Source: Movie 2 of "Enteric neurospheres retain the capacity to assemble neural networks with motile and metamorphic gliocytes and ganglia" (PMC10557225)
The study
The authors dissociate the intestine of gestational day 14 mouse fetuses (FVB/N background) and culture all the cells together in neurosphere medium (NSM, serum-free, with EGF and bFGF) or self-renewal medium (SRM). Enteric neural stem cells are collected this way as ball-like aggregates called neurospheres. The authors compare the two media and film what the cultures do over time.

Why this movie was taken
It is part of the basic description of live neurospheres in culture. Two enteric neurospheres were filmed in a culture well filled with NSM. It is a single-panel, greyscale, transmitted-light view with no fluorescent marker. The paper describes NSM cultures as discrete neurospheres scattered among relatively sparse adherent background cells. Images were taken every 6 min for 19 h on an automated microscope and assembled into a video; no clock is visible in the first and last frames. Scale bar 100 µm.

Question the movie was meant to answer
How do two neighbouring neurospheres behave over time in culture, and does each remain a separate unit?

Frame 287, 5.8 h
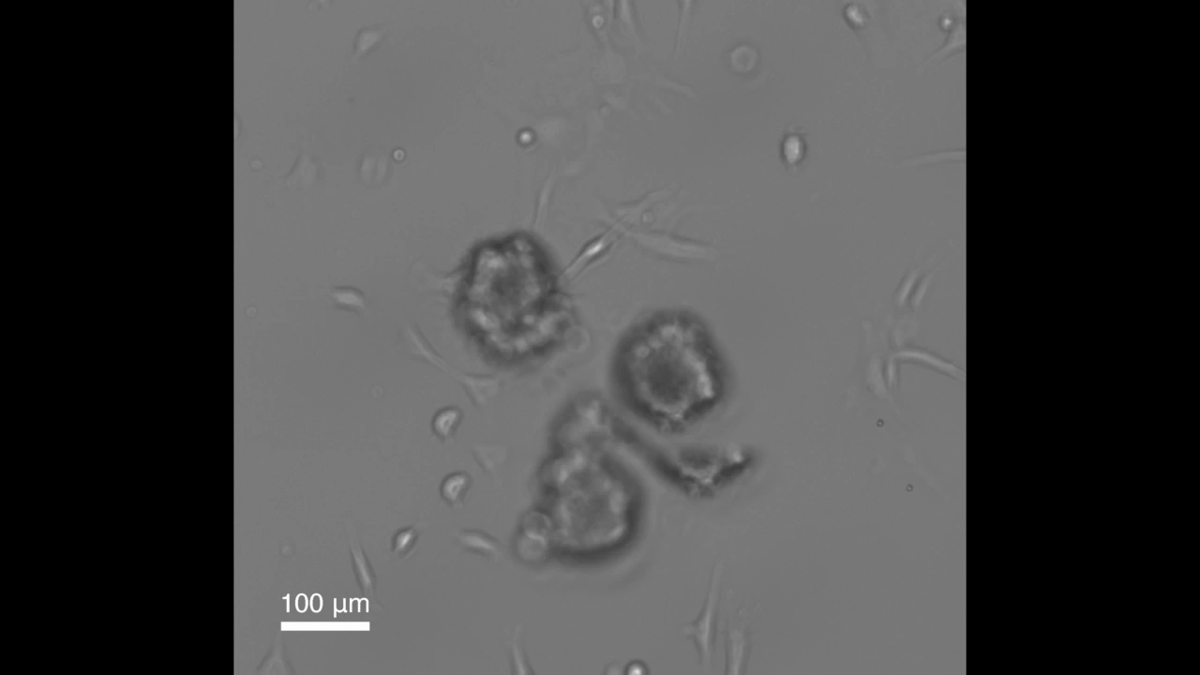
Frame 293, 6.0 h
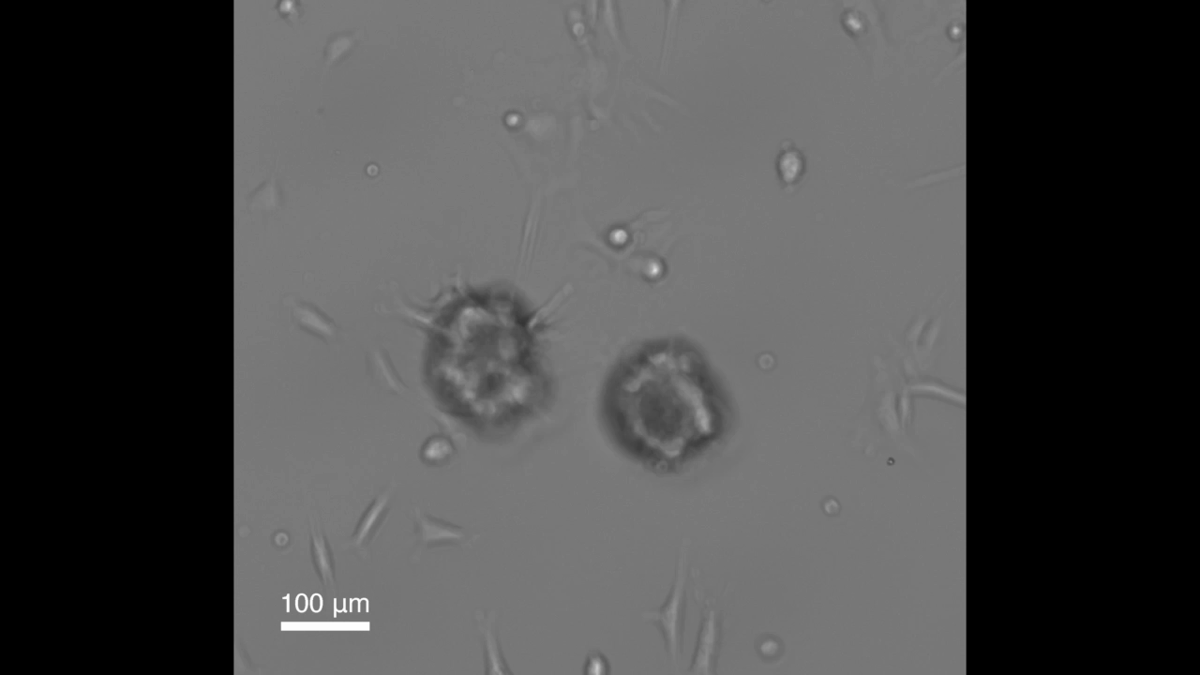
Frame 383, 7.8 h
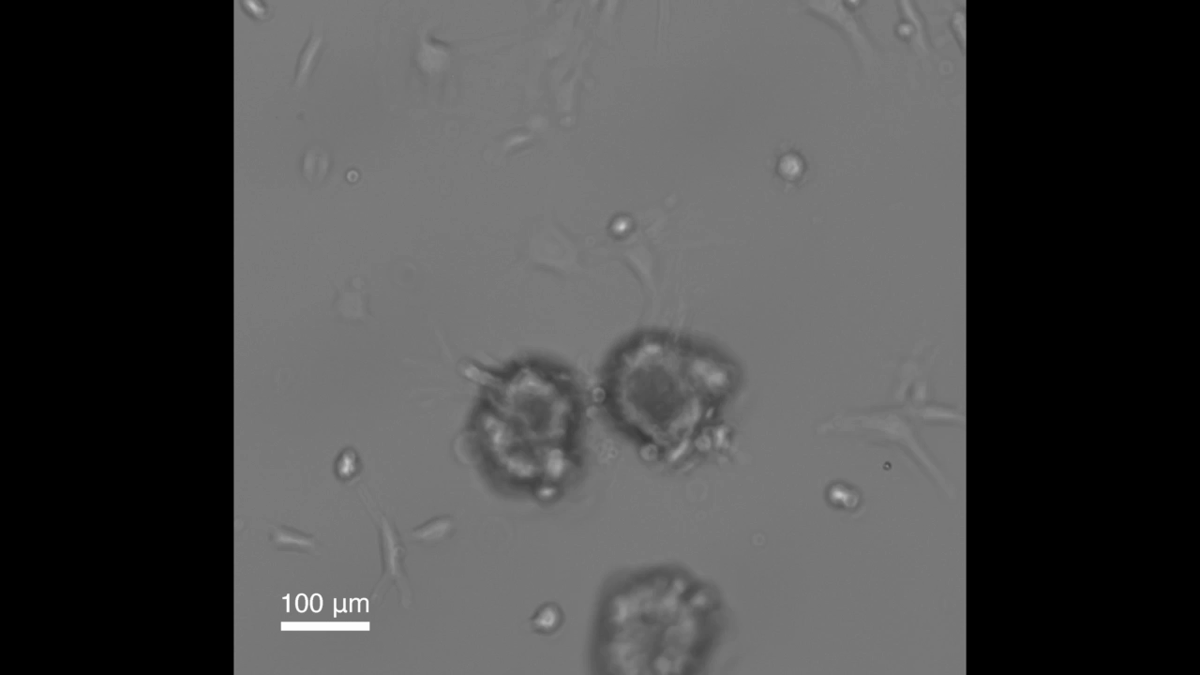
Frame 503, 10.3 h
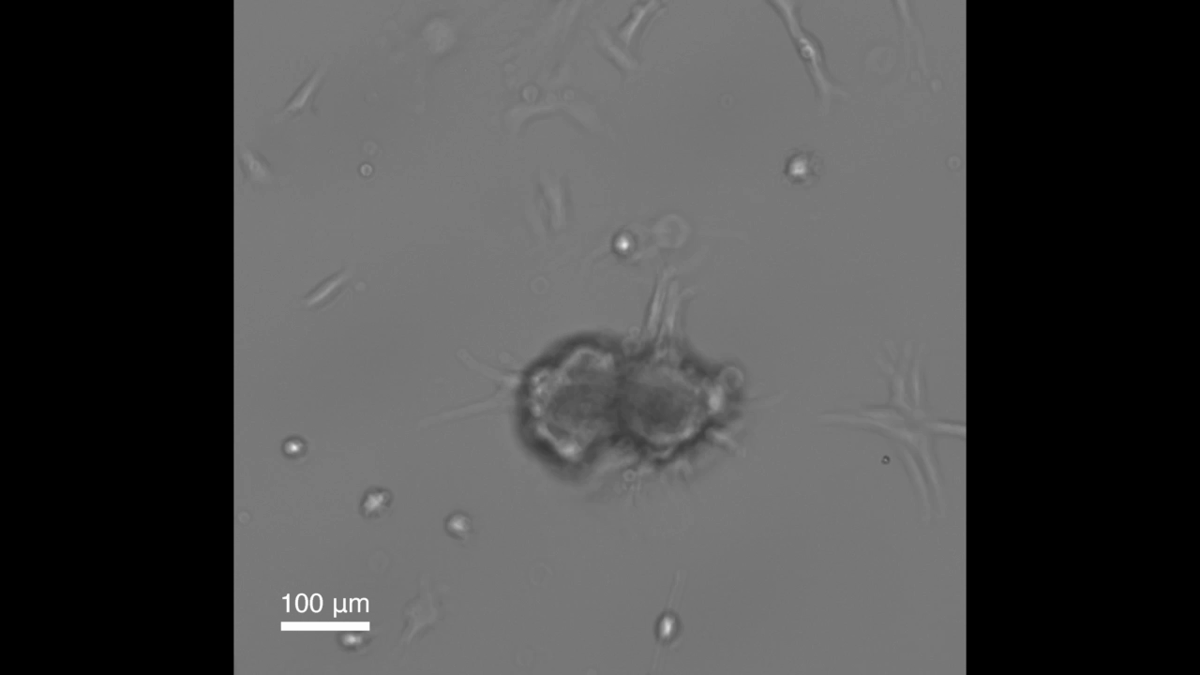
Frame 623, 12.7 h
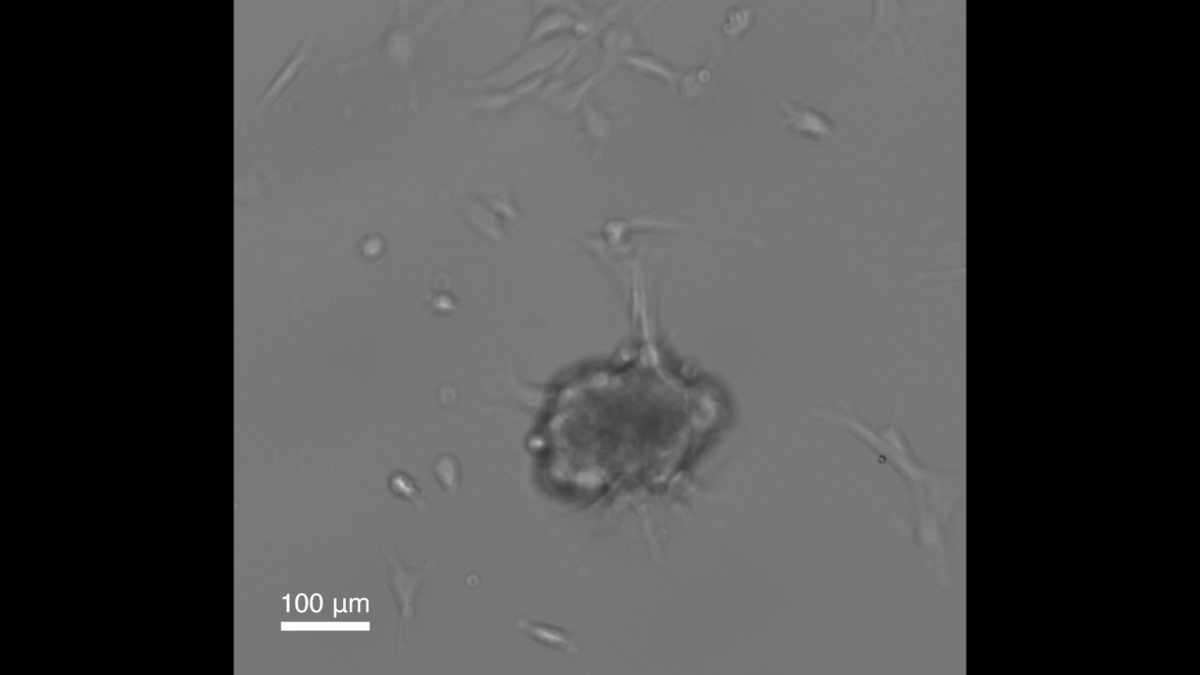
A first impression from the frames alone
A doublet of round cells moves onto the neighbour sphere while its upper processes grow. Seen: a stacked pair of bright round cells stands clear of the rim at 8.1 h, lies against it at 8.7 h, and one round cell sits on the rim at 9.2 h beside the emerging bundle. The bright round lawn cell farther out stays in place, so image shift alone does not explain the inward move. Round cells remain on the upper far rim at 10.8-11.4 h, though continuity is not established. The notes do not mention the pair. Inference: the sphere may recruit single or freshly divided cells, perhaps hauling them in along its processes. That would be a second route, besides fusion, by which a sphere stops representing one founding group.

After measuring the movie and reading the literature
Loose round cells stick to a gut neurosphere
One pair of loose round cells appeared about 50 µm from a ball of gut nerve-forming cells and reached its edge within about an hour, where they could no longer be followed, but no other tracked loose cell made such a trip and other cells left the ball.

What cannot be shown comes first. Whether the cells were pulled, were alive, or ended up inside the sphere needs labelled cells and focus data, which this movie lacks. The one frequency test available went against a general recruiting behaviour: of 17 persistent bright round tracks that began away from a sphere, only this doublet ended at a rim, and 22 of 25 objects first seen at similar distances lasted a single image. That count misses dim and very brief landings.

The doublet itself is real. At frame 391 the space above the right-hand sphere holds only faint processes; one image later two in-focus round cells are there, about 44 px (50 µm) from the edge. Against a fixed speck on the dish the lower cell moves 31 px (35 µm) inward in five steps and the upper one 82 px (93 µm) in twelve, while the first reader's landmark cell moves 20 px the same way. Image shift is not the cause. By 433 the lower cell is no longer separate and the rim bulges there; the upper one stays as a small ring until 469 and is lost at a stage jump. The round cells at 10.8-11.4 h are not shown to be the same.

The pair arrived complete, so it probably settled from the medium; a likely division in Movie 3 looks different. Thin processes were there first and looked thicker later, though that measurement is confounded. A steady approach fits a shortening tether, but no process was seen to shorten with a cell on it, a sideways jump suggests a loose hold, the speed is at the edge of what other objects do, and late travel is partly the rim drawing back.

Three further episodes of round cells attaching to the rim were seen by eye, making four, all from one pair of spheres. At least two cells went the other way. Loss from view does not prove uptake, and dead cells would look similar.

The passages and Figs. 1, 2 and 4 of the source paper report sphere fusion, cell death and outward migration, not single-cell arrivals; its authors already conclude that spheres are not clonal. The principle is known: single progenitors stick to neurospheres within seconds and filopodial contraction draws stuck cells together, and enteric cells spun onto enteric spheres mix in. What remains is one spontaneous, longer-range example in an enteric culture, a modest caution for sphere assays.

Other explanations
1. Passive drift of a loosely held pair, then sticking (about 0.4 for the approach phase). For: 22 of 25 nearby objects last one image, so traffic is heavy; jump at 403. Against: distance shrank in every one of five images.
2. Sphere moves onto the cells. For: spheres are merging, rim moves 15-30 px. Against: the pair moves 31 px in dish coordinates before the rim retracts. Contributes late only.
3. Dead cells or debris sticking (about 0.35, compatible with the reading). For: round, never seen to spread. The paper's NSM annexin-positive p75+ fraction is 5.1% before and 35.3% after detachment, which does not tell us about these cells. Not excluded.
4. Freshly divided pair (about 0.1). Against: no mother cell at the site one image earlier. A likely division in Movie 3 rounds at 289, is double at 305 and is gone or re-spread by 329 without joining the sphere.
5. Cells leaving rather than entering: wrong for the doublet, true of at least 2 others.
6. Image shift, splice or compression: excluded by speck and lawn cell.
7. Cell passing over or under the rim: cannot be excluded without focus data.

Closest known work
NEAREST: PMC3367915 (opened): optically trapped single neural progenitors stick irreversibly to each other and to neurospheres in about 5 s, by membrane or filopodia; after sticking, filopodial contraction draws two cells together; the authors say this undermines clonality. Same: single-cell capture, process pulling, the clonality conclusion. Different: forced contact, seconds, a few µm, CNS-type neurospheres. Left as new: one spontaneous, longer-range approach beside an enteric sphere.
PMC3553067 (opened): labelled enteric cells centrifuged onto unlabelled enteric spheres make chimeras, label spreading inward by 96 h. Same: added enteric cells join a sphere. Different: forced, joining not filmed.
PMC4370605 (opened): enteric spheres from mixed gut cultures; passages read show no single-cell capture.
PMC7865010 (abstract only): aggregation confounds mammosphere clonality. PMC4448751 (abstract only): adhesion and aggregation of enteric neural cells.

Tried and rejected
Automatic linking lost the doublet at the rim, so positions after 427 rest on hand-seeded peaks. The automatic count is conservative: it treats the doublet as one object, misses dim rings and elongated cells, and did not pick up the 391 landing as a 3-image track, so 1 of 17 is not a true capture rate. Speed was not exceptional. Linking the doublet to the 10.8-11.4 h rings failed. In situ division rejected. Stripe contrast is only indicative. A late montage (763-925) and an early one (71-359) showed no further clear approach from afar, though small round cells sit on the late rim. Searches found no film of spontaneous single-cell capture by enteric spheres, but cover only open titles and abstracts.

